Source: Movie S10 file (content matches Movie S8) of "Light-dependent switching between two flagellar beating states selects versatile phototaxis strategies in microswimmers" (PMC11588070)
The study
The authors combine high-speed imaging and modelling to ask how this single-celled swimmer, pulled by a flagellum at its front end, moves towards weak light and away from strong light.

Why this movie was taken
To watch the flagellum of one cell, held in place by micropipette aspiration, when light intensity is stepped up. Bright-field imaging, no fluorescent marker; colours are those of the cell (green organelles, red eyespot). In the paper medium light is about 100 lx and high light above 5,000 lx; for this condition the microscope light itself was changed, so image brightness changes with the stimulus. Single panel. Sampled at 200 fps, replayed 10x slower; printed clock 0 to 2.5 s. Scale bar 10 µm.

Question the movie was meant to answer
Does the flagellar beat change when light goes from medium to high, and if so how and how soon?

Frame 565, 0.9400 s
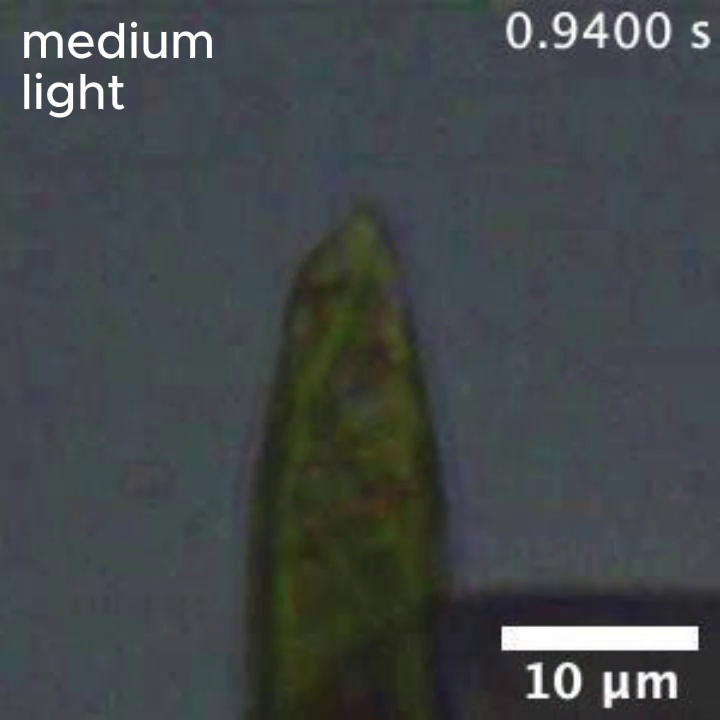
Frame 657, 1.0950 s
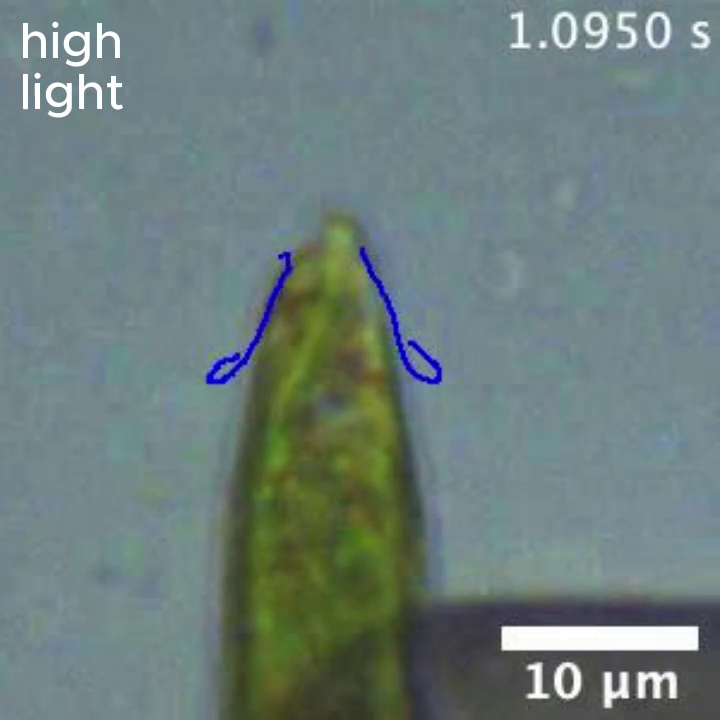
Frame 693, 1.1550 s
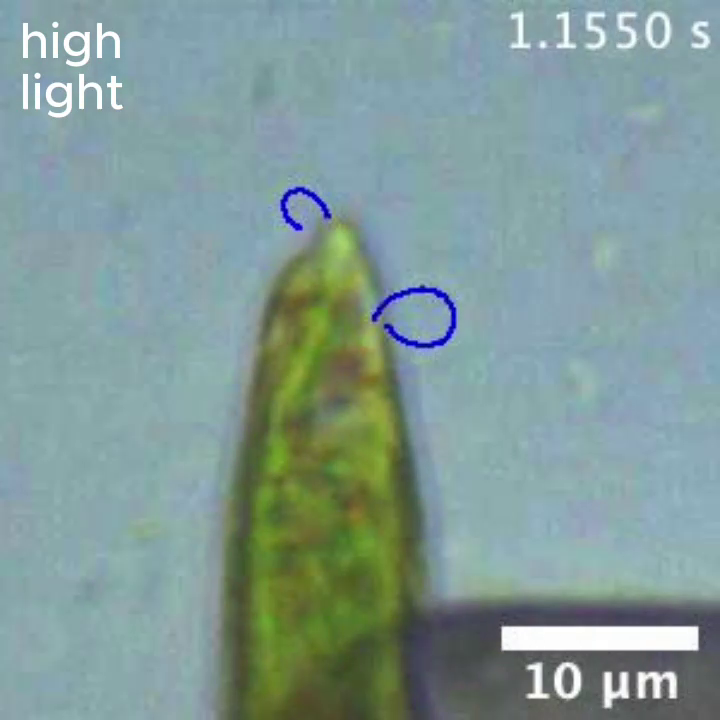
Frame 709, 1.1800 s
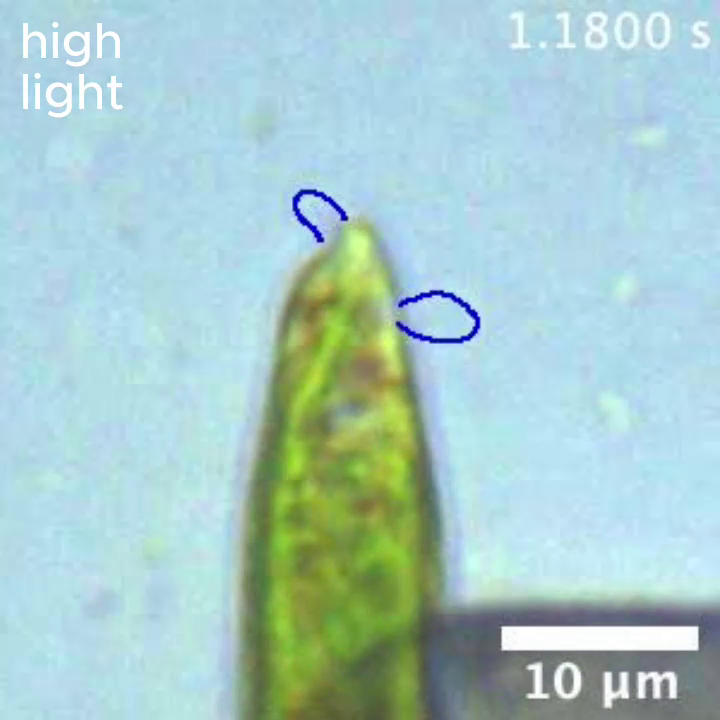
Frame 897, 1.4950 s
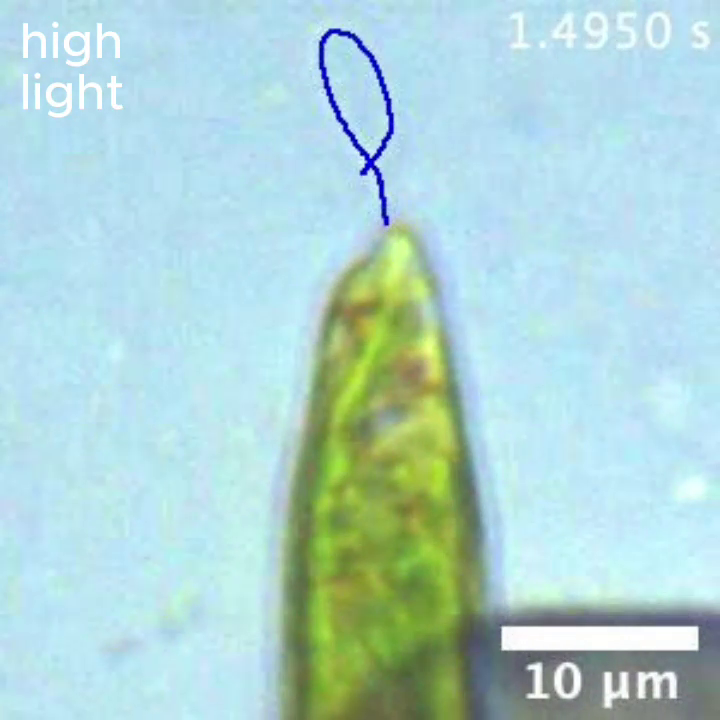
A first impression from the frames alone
The switch starts on one side: the shouldered-side loop goes forward while the opposite loop shrinks. Seen: at 1.285-1.290 s the flagellum still begins a stroke with loops on both flanks. The shouldered-side loop then rises ahead of the apex while the other shrinks, and by 1.335 s everything visible is ahead of the apex. Inference: both visible loops are probably parts of one flagellum that crosses the body. The switch could then be a change in bend direction or bend plane near the base that unwinds the crossing segment, rather than a uniform rescaling of the stroke. This would show how one axoneme passes from a swept-back lasso to a forward beat, within one or two cycles.

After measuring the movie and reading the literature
Euglena changes stroke by losing one loop
In one held Euglena given brighter light, the flagellum's loop on one side of the cell tip grew and moved forward while the loop on the other side shrank away within about two beats, and the forward stroke then lengthened over several more beats.

Euglena swims with one front flagellum. In the swimming stroke it appears as a loop on each side of the cell tip; in the turning stroke it is held ahead of the tip. How does it pass from one to the other?

What limits the answer comes first. Every position is from the authors' manual 2D trace; the flank filament could not be recovered from raw pixels. There is no 3D imaging, so where along the flagellum the change begins is untested.

In the main movie, one event in one cell, the two loops rise and fall together before the switch (r = +0.69, 67 frames). From 1.290 to 1.300 s the left loop grows from 8.6 to 14.7 um while the right falls from 11.0 to 4.6 um. The right loop returns briefly at 1.310 s, then only a remnant. Forward reach then climbs over successive beats: 3.2, 4.7, 6.4, 7.6, 8.6, 8.9 and 10.3 um. Losing a loop takes about two beats, full extension about seven. Frames 694-771 show no change.

The first reader said the switch starts on one side. That is not shown: the left loop leaves its earlier range in the same 5 ms frame in which the right one falls. What is seen is a one-sided outcome.

Four of four other movies contain the loss or return of one flank loop; two were measured. In sm09 the flank loop is present in 18 of 18 traced frames, absent in 15 of 15, returns in 3, then is absent in 13 of 13, while the other loop's reach rises irregularly from 2.9-7.3 to 18.8 um. The temporary return shows the path can reverse. In sm11 the flank loop is restored in 23 of 25 frames from 385, with the other loop further forward in 23 of 23. sm08 and sm03 were judged by eye. Exchange of length within a beat is clean only in the main event.

The authors' unbroken line across the apex in sm08 supports one crossing filament. A forward tilt of the whole non-planar beat could give the same projection and is not excluded.

The supplement already says switching is continuous with a few transient beats, which were neglected; Figs 6C and S11 plot one angle. Staged switching is known in Leishmania (PMC7595685). What is left is the measured geometry of those neglected beats: modest, and a new case of a known kind.

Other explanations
1. Whole-beat tilt in 3D: the stroke tilts forward about its base and one side appears to lose its loop only in projection. For: the beat is strongly non-planar and looks different from different sides; both sides change in the same frame. Against: the same arrangement in 4 of 4 other movies, but orientations are few and uncontrolled. Likelihood 0.4; not excluded.
2. Tracing artefact: the right loop was there but not drawn. For: flank filament not visible in raw pixels even where drawn. Against: forward filament visible at 811 and 943, and the same end states in published figures. Likelihood 0.1 for the main sequence, higher for exact lengths.
3. Uniform enlargement of one stroke. Against: L share rises from 0.42 to above 0.75 by 1.300 s. For: the later rise in reach does look like progressive extension. Likelihood 0.05 for the first beat.
4. Spontaneous switch unrelated to light. For: stochastic switching is documented. Against: latency 0.285 s after 1.000 s fits the paper's 0.23 +/- 0.06 s. Likelihood 0.1; geometry does not depend on it.
5. Cell or pipette motion. Against: coordinates follow the apex and axis; no visible rotation in 742-808. Likelihood 0.03.

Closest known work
Nearest: PMC11588070 (source; opened). Same: both end states, continuous switching through a few transient beats. Left as new: measured geometry of those beats.
PMC7595685 (opened passages). Same kind: in Leishmania a single flagellum changes beat in stages over several beats, with fixed polarity. Differs: wave direction reverses, traced automatically, different organism; its base-first order is not shown here.
PMC8075587 (opened passages). Same: Euglena loops are 2D traces of torsion dipoles, and extension from the body changes with light (citing Tsang 2018). Differs: models the steady beat.
PMC5325543 (opened passages). Same: Euglena step-up responses. Differs: whole-cell motion; no flagellar shape in the passages read.
Tsang 2018 and Rossi 2017 were not returned by the searches and were not read; Tsang 2018 could already show transient beats.

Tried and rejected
Raw-pixel recovery of the flank filament by registration and median subtraction failed even where the overlay draws it, so raw absence is no evidence. Frequency change: none clear. Eyespot side in the main cell: uncertain, coloured patches on both sides. Automatic apex finding in sm09 failed (position jumped), so its side split from a check was discarded and repeated with a fixed apex. Start at frame 694: rejected. 'One side starts first': not shown, both change in the same frame. Abrupt jump: not supported, since reach levels off after about seven beats.

